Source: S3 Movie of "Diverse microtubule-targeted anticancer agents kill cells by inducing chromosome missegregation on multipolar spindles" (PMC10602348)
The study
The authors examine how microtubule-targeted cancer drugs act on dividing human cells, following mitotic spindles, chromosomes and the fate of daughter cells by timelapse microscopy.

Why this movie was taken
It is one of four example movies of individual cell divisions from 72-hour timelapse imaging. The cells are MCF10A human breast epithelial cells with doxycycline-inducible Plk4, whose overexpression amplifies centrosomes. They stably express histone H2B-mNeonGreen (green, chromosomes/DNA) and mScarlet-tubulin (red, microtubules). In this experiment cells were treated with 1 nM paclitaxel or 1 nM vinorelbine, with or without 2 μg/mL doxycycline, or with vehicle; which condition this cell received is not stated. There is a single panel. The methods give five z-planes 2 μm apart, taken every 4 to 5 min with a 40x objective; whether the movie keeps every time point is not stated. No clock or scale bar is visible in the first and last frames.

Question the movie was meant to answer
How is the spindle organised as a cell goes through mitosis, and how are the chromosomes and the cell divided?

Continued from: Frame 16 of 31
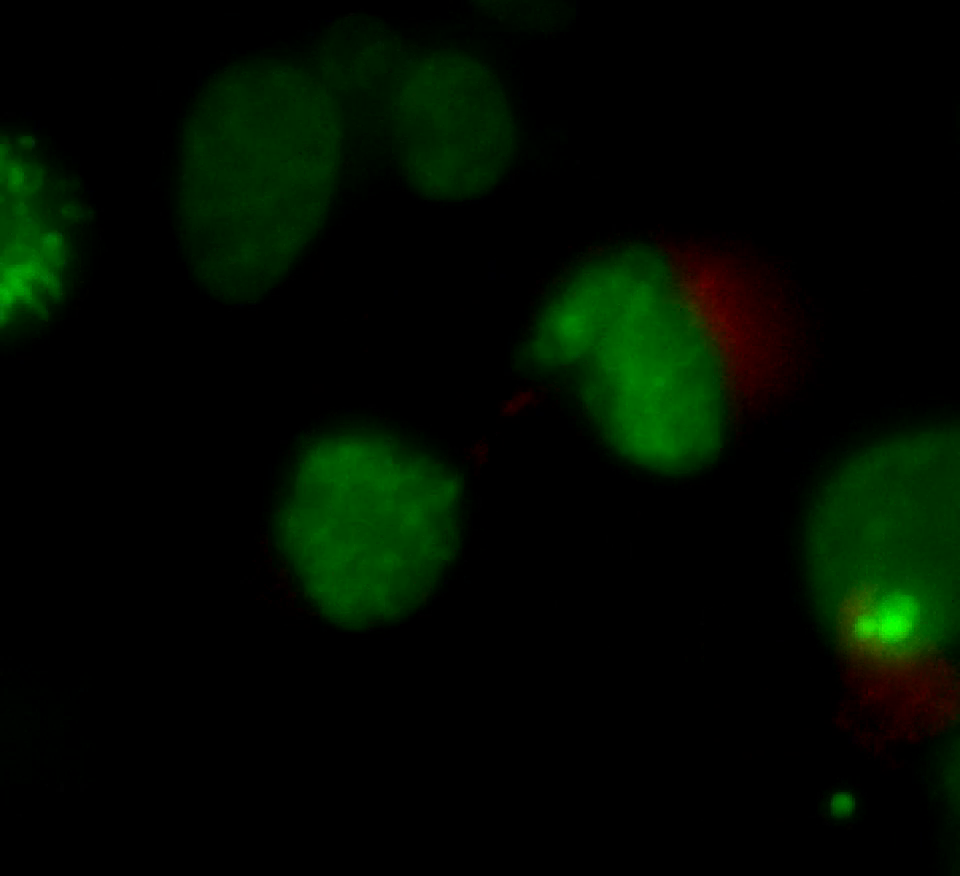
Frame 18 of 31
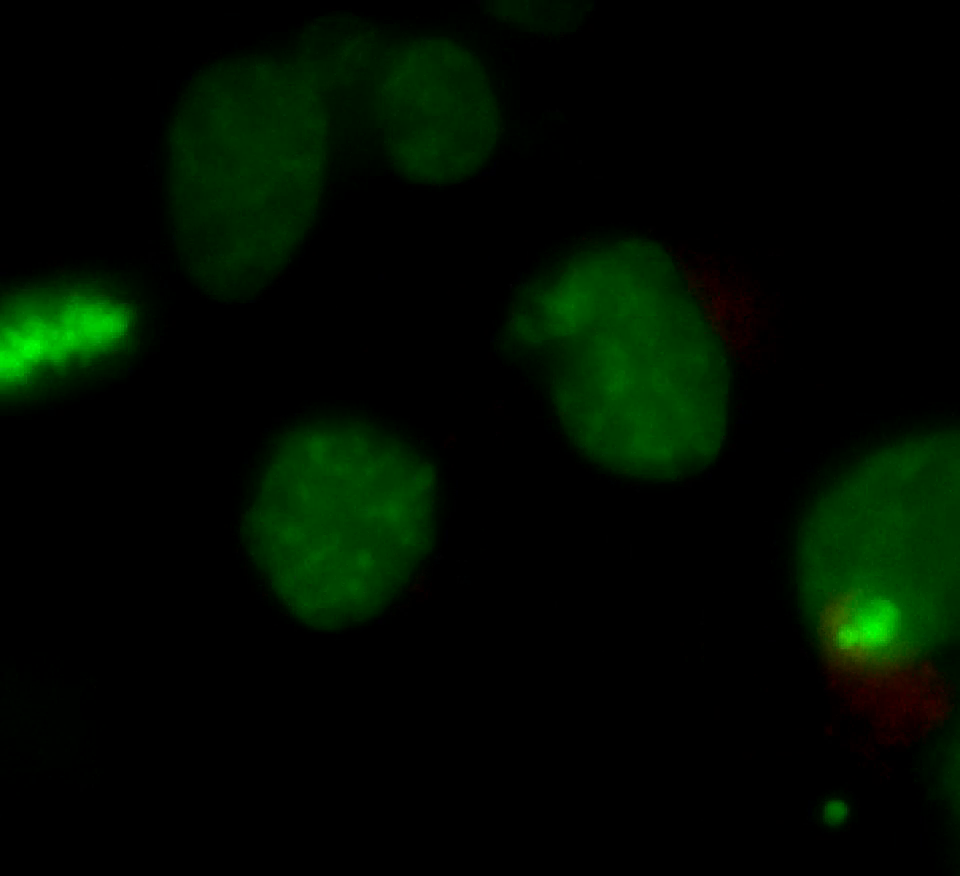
The daughters carry on into early G1, their nuclei still decondensing. H2B-labelled chromatin dims further and loosens into a mottled texture, probably as denser heterochromatin stands out from chromatin that has opened up. In the lobed nucleus the main lobe swells, while the cleft stays about as deep, so the third pole's chromosomes look part of one continuous but still hooked nucleus. Its small lobe stays denser with a knobbly tip, and a tiny attached micronucleus there can't be excluded.

The tubulin cap beside that nucleus shrinks and dims, supporting the idea that this daughter is flattening later than its sister. The two bridge segments fade to a pair of very faint spots that still flank the gap, so microtubule stubs probably persist on either side of the midbody while the bundle disassembles. Abscission is therefore possible but unproven.

The dividing neighbour gathers its scattered chromosomes into one compact plate within two recorded frames. The visible part shows no branches, unlike the earlier Y, suggesting a bipolar spindle, though its tubulin is undetectable and part of the cell lies out of view.

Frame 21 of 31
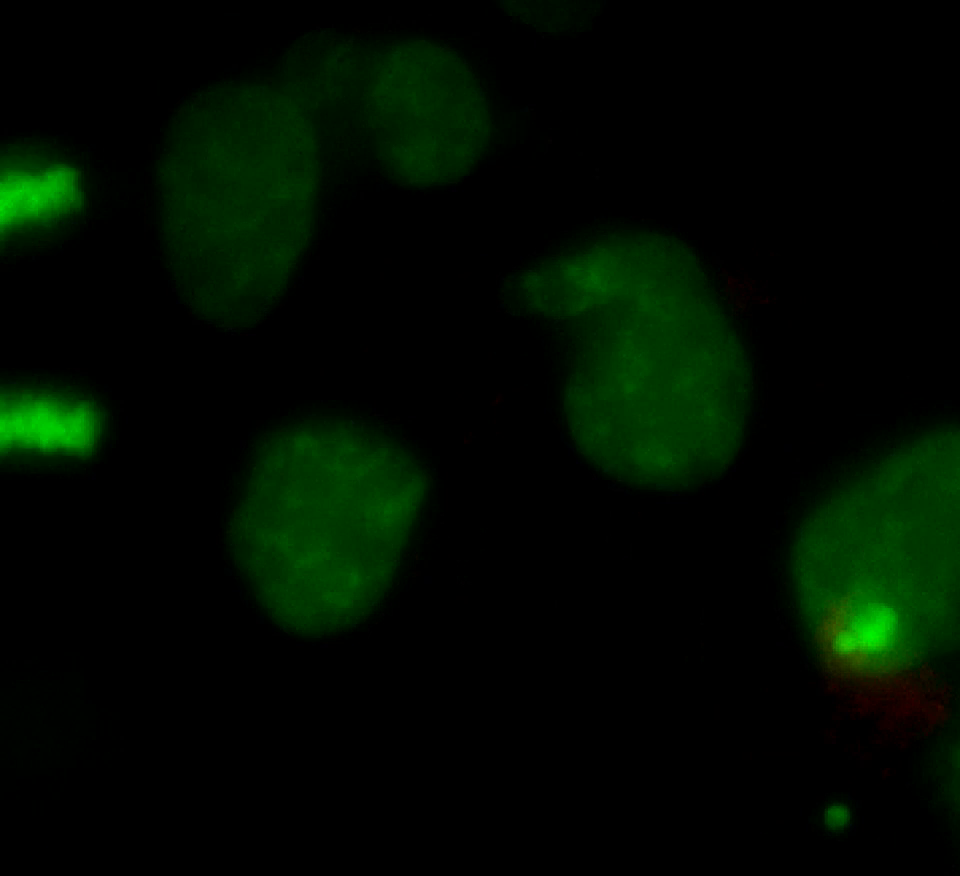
The neighbour at the edge now enters anaphase and separates its chromosomes two ways. Its plate turns slightly, then splits within one recorded step into two parallel H2B-labelled bars already far apart, as expected when separase cuts cohesin on all sister pairs almost at once. The visible part has no third mass or lagging chromatin, which supports the bipolar spindle suggested earlier. It went from scattered chromosomes to anaphase in about six frames, as the central cell did. Three poles therefore did not slow that cell relative to this neighbour, but the study's example of a normal two-pole division needed only about four frames, so both cells may have been somewhat delayed. If both share a treatment, that treatment doesn't make every division multipolar.

The two daughters continue in early G1, their chromatin dimming and smoothing. The last tubulin cap nearly disappears, probably as its daughter flattens. Two very faint tubulin spots still mark the bridge between the daughters, so its microtubules had not fully gone. The cleft of the hooked nucleus deepens: the main lobe rounds up while the small lobe persists as a narrow, denser projection.

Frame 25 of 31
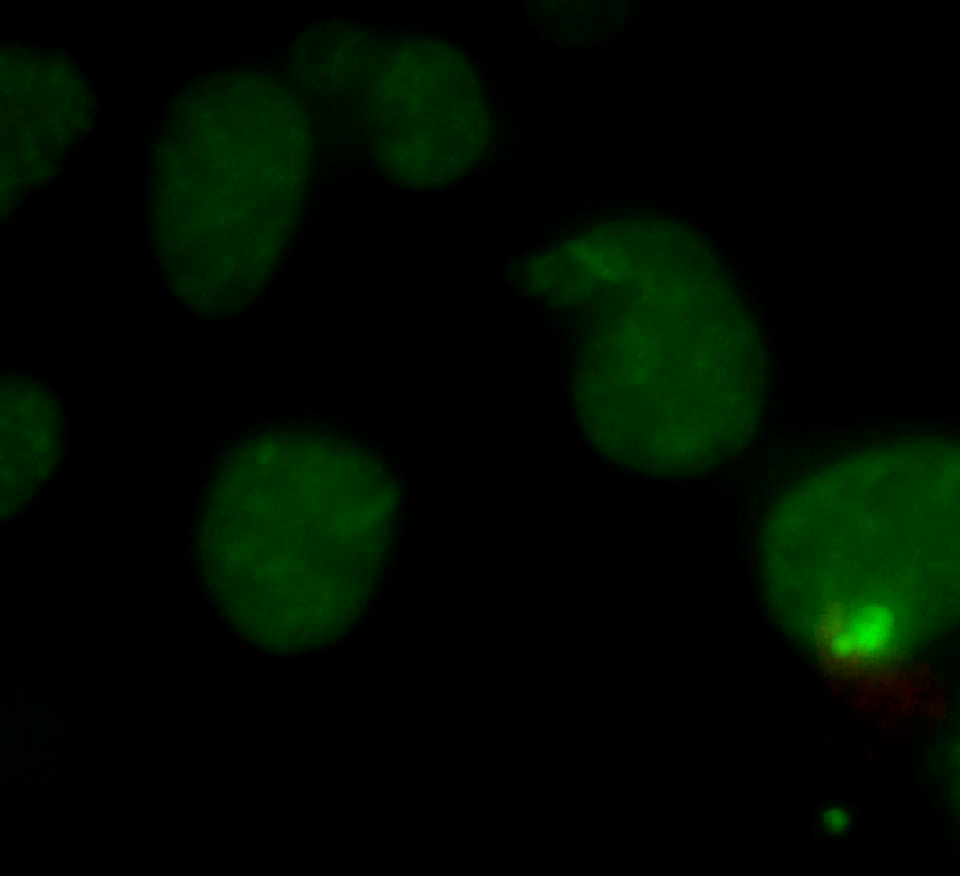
The neighbour at the edge finishes separating its chromosomes and re-forms two nuclei. Its H2B-labelled sets first move further apart, most of it within one recorded step, probably as the central spindle elongates and cortical motors pull on the poles. The sets then dim, soften and spread into two rounded bodies, as expected when falling Cdk1 activity lets chromatin decondense. One set does so a step before the other, but the later one is still tilted nearly edge-on, so viewing angle may explain the lag. No third mass or visible micronucleus appears, which keeps supporting a bipolar division, although part of the cell and any furrow are out of view.

The central cell's daughters change little. The two faint tubulin spots of the bridge drop out of view, roughly ten frames after the furrow closed, so the last bridge microtubules have probably disassembled; that fits abscission but does not prove it. The last tubulin cap also fades, consistent with an interphase array too dim to show here. The hooked nucleus keeps its small lobe, with a bright line at its base that is probably a fold, so the third pole's chromosomes seem to have left a lasting shape defect.

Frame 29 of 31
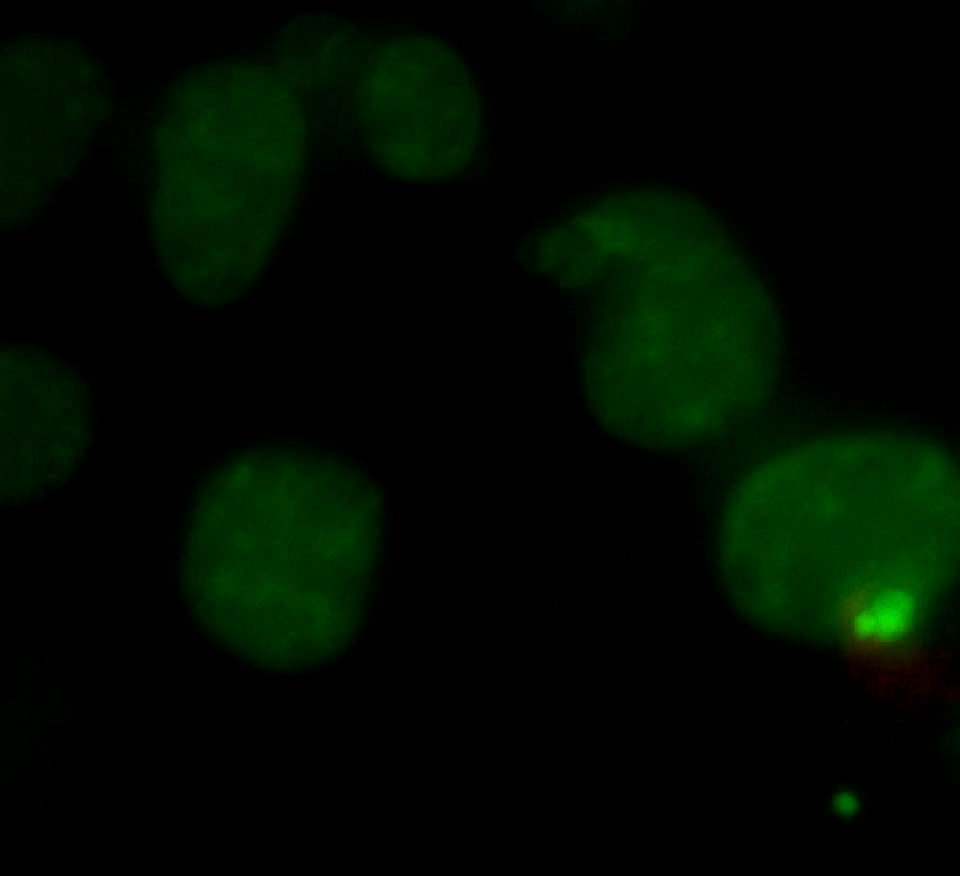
The daughters settle into early G1 and their sister nuclei drift steadily apart, probably as the flattened cells crawl away from each other. Nothing visible tethers them, but the frames can't show whether abscission is complete. The hooked nucleus keeps its cleft and narrow lobe, while the bright H2B line at its base blurs, as a fold might when it relaxes or turns. The three-pole division has thus left two daughters, one with a persistently misshapen nucleus. Any unequal chromosome content can't be counted here.

The edge neighbour's two daughter nuclei enlarge, dim and lose some of their mottling, consistent with continued decondensation and nuclear swelling, although they are also sliding further into view.

The intense H2B body and the separate small fragment shift together, while the nucleus overlapping the body moves the other way. This favours remains of a dead cell, perhaps lying over its neighbour or engulfed by it, over a micronucleus.

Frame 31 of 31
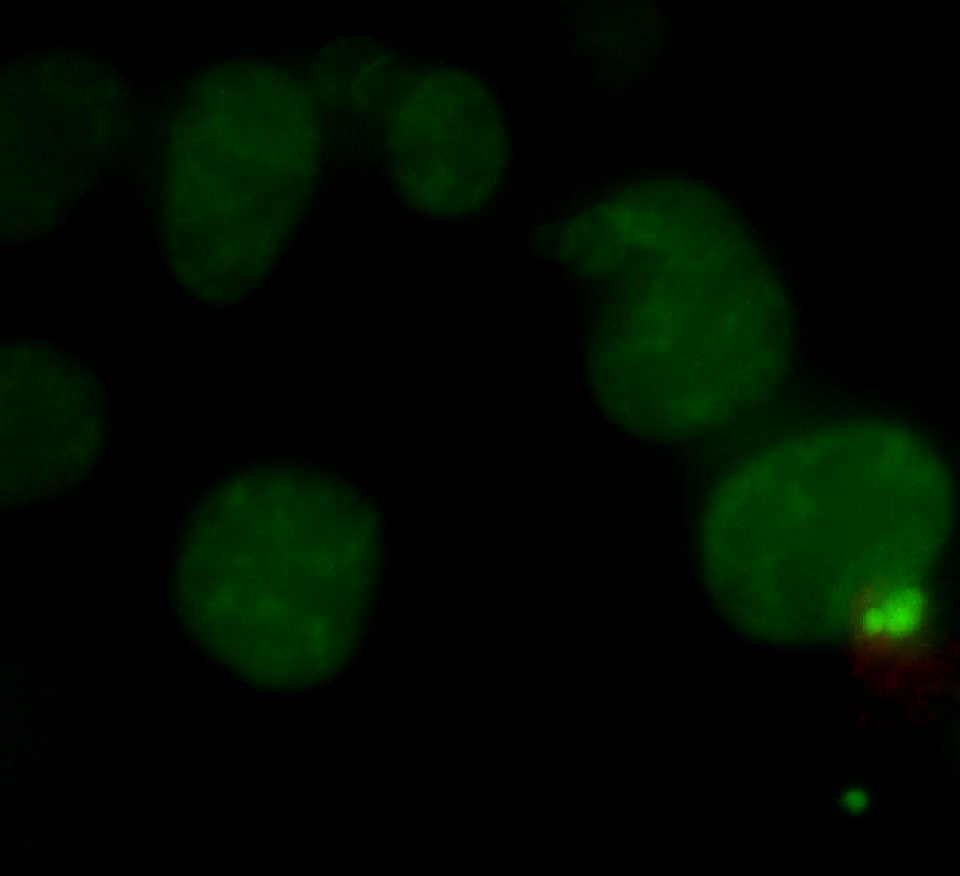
The two daughters stay in early G1 and change little, which suggests the division's outcome is settled for now. Their nuclei drift slightly further apart, so nothing suggests that the furrow has regressed to leave one binucleate cell, although completed abscission still can't be shown. The hooked nucleus keeps its cleft and narrow lobe, with a faint knob of H2B signal at the tip. That knob could be a nuclear bleb or a tiny attached micronucleus.

The system has therefore gone from about eight tubulin foci, clustered through six and five to three poles, through a three-way anaphase to a two-way cytokinesis. Chromosomes from two poles ended up in one daughter, so both are probably aneuploid, though copy number and later survival are not shown.

The edge neighbour's daughters remain as two separate nuclei and slide further into view. The intense H2B body again moves with its fragment and against the nucleus it overlaps, supporting dead-cell remains.

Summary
A mitotic spindle uses microtubules and motors to align chromosomes between poles, separate sisters and position the cleavage furrow. Times are approximate, assuming every 4 to 5 min time point was kept. In frames 1-5 (0 to about 20 min), the central cell condensed its H2B-labelled chromatin, built about eight tubulin foci and lost its nuclear envelope, probably because it had extra centrosomes. By frame 9 (32-40 min), these had clustered through six and about five foci to three poles, probably through dynein and HSET, and the chromosomes formed a Y of shared plates. This arrangement persisted at frame 10. At frame 11 (40-50 min), the sisters separated three ways. At frame 12 one furrow formed, with two poles' chromosome sets joined in one lobe, and by frame 13 (48-60 min) midzone microtubules converged in the bridge. From frame 16 (60-75 min), two nuclei decondensed, one of them hooked, while faint bridge microtubules lingered until frame 21 (80-100 min). Both nuclei remained separate through frame 31 (120-150 min).

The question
The spindle began with about eight tubulin foci (frames 4-5), six to five in frames 6-7, and clustered to three poles, which shared a Y-shaped metaphase (frames 9-10). Chromosomes separated into three masses (frame 11), but one furrow divided the cell in two (frames 12-13). One daughter received one pole's set; the other received two, which merged into a single hooked nucleus (frames 16-31). The movie answers clearly for the sequence of spindle shapes and the two-way division. It answers only partly for pole number, because either large pole may hide two centres (both look two-lobed at frame 11), and for segregation, because chromosome content can't be counted. Abscission, centriole number and the effect of treatment are not shown.

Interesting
1. The cell separated chromosomes three ways but furrowed once. The third pole sat close to the broad pole with few chromosomes between them, so their midzone may have been too weak to activate RhoA. The outcome is clear; the cause is a guess. Imaging a RhoA sensor with PRC1 or Ect2, across a range of pole spacings, would test it.

2. The hooked nucleus kept a narrow lobe with a faint knob for at least 15 frames. The third set, joined to its neighbour late, may have been enclosed with a weak or uneven envelope. The shape is certain, but whether the knob is a bleb or a micronucleus is not. Lamin B1, an NLS reporter and cGAS imaging, with longer tracking, would help.

3. Time from envelope breakdown to anaphase did not simply follow pole number. This cell took about six frames, like its apparently bipolar neighbour, against about four in the study's normal two-pole example, eleven in a multipolar spindle that became bipolar and fourteen in one that stayed three-way. Multipolar RPE1 cells were reported to take about twice as long as bipolar ones (PMC2719800), so this cell may have escaped most of the delay by attaching its kinetochores quickly. Confidence is low: these are single cells, and treatment and frame interval may differ. Timing many cells with a Mad2 reporter and a centrin marker would test it.

